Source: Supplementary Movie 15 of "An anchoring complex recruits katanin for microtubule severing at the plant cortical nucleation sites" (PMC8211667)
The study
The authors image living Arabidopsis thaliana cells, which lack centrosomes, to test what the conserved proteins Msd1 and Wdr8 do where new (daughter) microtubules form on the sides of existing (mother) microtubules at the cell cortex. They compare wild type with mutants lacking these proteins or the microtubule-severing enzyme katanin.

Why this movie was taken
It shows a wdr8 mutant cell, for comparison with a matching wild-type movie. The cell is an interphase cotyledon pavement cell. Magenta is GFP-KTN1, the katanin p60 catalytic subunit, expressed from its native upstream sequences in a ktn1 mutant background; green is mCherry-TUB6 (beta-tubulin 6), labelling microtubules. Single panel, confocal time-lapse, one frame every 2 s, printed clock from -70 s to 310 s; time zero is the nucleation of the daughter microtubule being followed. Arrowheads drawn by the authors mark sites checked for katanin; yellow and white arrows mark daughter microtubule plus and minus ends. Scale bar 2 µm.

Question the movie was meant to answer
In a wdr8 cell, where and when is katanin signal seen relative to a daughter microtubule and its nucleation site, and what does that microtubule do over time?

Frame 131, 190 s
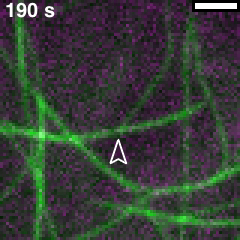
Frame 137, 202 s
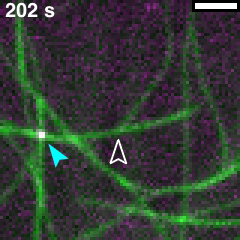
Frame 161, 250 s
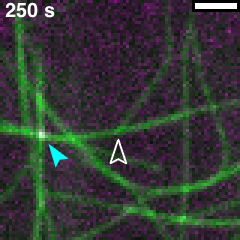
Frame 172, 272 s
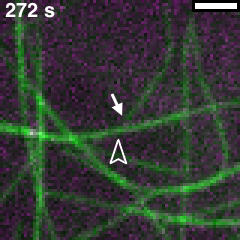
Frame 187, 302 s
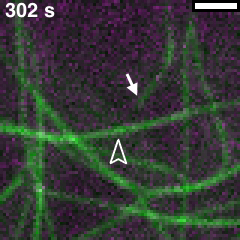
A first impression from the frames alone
Katanin occupancy at the mother's main crossover may follow the lifetime of one vertical microtubule. Seen: KTN1 sits on this crossover for most of 194-270 s and returns at about 282-294 s, with no visible cut. In the same period a vertical strand extends beyond the oblique strand, by roughly 1 µm between about 222 and 250 s, apparently from the KTN1-loaded crossover. A vertical microtubule there then shrinks back through the crossover at about 288-296 s, and KTN1 is gone by 296-298 s. Inference: if these are the same microtubule, katanin is held by one particular crossing geometry and leaves when a partner disappears, rather than when it cuts. The notes describe the occupancy and the later loss but not the strand's extension. Alternatives are that the new plus end came from a hidden cut inside the bundle, or that the overlap in time is chance.

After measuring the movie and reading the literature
Katanin at a busy crossover: partner-lifetime link unproven
At one crowded microtubule crossover the cutting enzyme katanin was lost both times a crossing microtubule clearly shrank away, but eight of its ten falls happened without such a loss, so its stay is not set by one microtubule's lifetime.

In this wdr8 cell katanin (GFP-KTN1) gathers where the mother bundle meets a vertical bundle. The first reader proposed that one vertical microtubule holds it there, and that it leaves when this partner goes rather than when it cuts. The decisive test, many crossovers with single filaments aligned to partner ends, could not be run on these bundles; what follows is one site.

The sight is mostly real. KTN1 is strong at 194-270 s and returns at 280-294 s, well above background and not from tubulin bleed-through. A plus end emerges above the oblique strand at about 205 s, grows about 3.2 µm by 258 s, and the same track empties at 286-294 s, when KTN1 falls. The growing end cannot be traced to the loaded crossover, and the shrinking end does not clearly pass below it.

The reading survives only in a narrow form. KTN1 falls at 2 of 2 clean vertical retractions: at -16 s, where the front passes right through the crossover and KTN1 was weak, and at 292-296 s. KTN1 is also higher when more vertical tubulin is present, and absent at -12 to 28 s when no vertical filament crosses. A shift test gives p = 0.023 with all six tubulin drops, but four of those are not clean filament losses; with three drops p is 0.087. Against the full claim, 8 of 10 KTN1 falls have no clean retraction, KTN1 is low at 272-278 s with the strand present, and strong KTN1 starts about 17 s after the strand's estimated passage.

'No visible cut' also needs care. At a crossover 0.4 µm away KTN1 precedes loss of a strand starting there at 272 s. At 294-304 s the mother's left arm recedes from the main crossover itself. Whether that is a cut, a catastrophe or one bent filament is untested, and a loss of this size is not rare at this site.

In the three other movies opened I did not find the pattern, but did not align partner ends there. My earlier count of cut-like endings, 8 of 12, did not hold up: 5 of 12 pass a control-time test, one possibly through a drawn arrow, and that test misses 2 of 3 annotated events.

The paper marks this site only as a crossover (Fig. 3c) and aligns KTN1 to severing (Fig. 6). The nearest review already links crossover lifetime to katanin's opportunity to cut. Katanin needing a crossing, and going when the crossing goes, is what that view predicts.

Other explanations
1. Partner-release model (the reader's, narrowed): KTN1 leaves when a crossing filament retracts. FOR: 2 of 2 clean retractions; at -16 s the front is seen passing right through the crossover, so no cut there explains it. AGAINST: 8 of 10 falls lack it; the -16 s KTN1 signal is weak; at 294 s a second loss begins at the same place; strong KTN1 starts about 17 s after the estimated passage. About 15%. The stronger version, that dwell equals one filament's lifetime, is contradicted.

2. One bent filament joining the vertical strand to the mother's left arm. FOR: the front is continuous, 288 s at the top, 292-294 s at the crossover, 298-304 s on the left. AGAINST: about a 90 degree turn, unusual for these microtubules (established knowledge), and about a threefold speed change (inference). About 10%.

3. A hidden cut inside the bundle made the new plus end: no step seen; not excluded. About 5%.

4. Focus or display artefact: tubulin segments do move together near 240 and 262 s, but the fronts are sloped and left-site KTN1 stays bright at 260-270 s. About 5%.

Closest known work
- PMC10095862 (review, passages opened): nearest. Crossovers attract katanin, perhaps through lattice deformation; longer crossover lifetime gives katanin more time to cut. Same: crossover lifetime matters. Differs: no statement found that katanin leaves when a partner retracts. Left as new: only that possibility, 2 events at one site.
- PMC8211667 (source, opened): KTN1 at crossovers, Wdr8-independent, aligned to cuts. Differs: no partner-lifetime analysis found.
- PMC10095967 (model, passages opened): severing at crossovers; no KTN1 dwell in the passages read.
- PMC10756542 (not opened, abstract opening only): SPIRAL2 and stabilisation after severing.

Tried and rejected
- Bleed-through and repeated frames: rejected.
- Focus as sole cause of the 272 s KTN1 loss: rejected; the left site stays bright through the dip.
- Frame-to-frame KTN1/tubulin coupling: -0.09, against a level correlation of 0.59.
- My first claim that 8 of 12 comparison episodes end in one-sided loss rested on viewing difference maps. Scored against each site's own control times, 5 of 12 pass 5% (M15 left and lower; M28 at 9,36 and annotated; M14 at 24,74), and the M28 annotated score may include a drawn arrow. The test is insensitive: 2 of 3 author-annotated events (M27, M14 branch) fail it at 0.23 and 0.13. The 8 of 12 claim is withdrawn.
- The 270 s score at the main site (-67) points at the drawn arrowhead and was discarded.
- The 80 s tubulin drop as a filament loss: rejected; it is diffuse.
- The detector list contains drawn arrowheads as false sites.

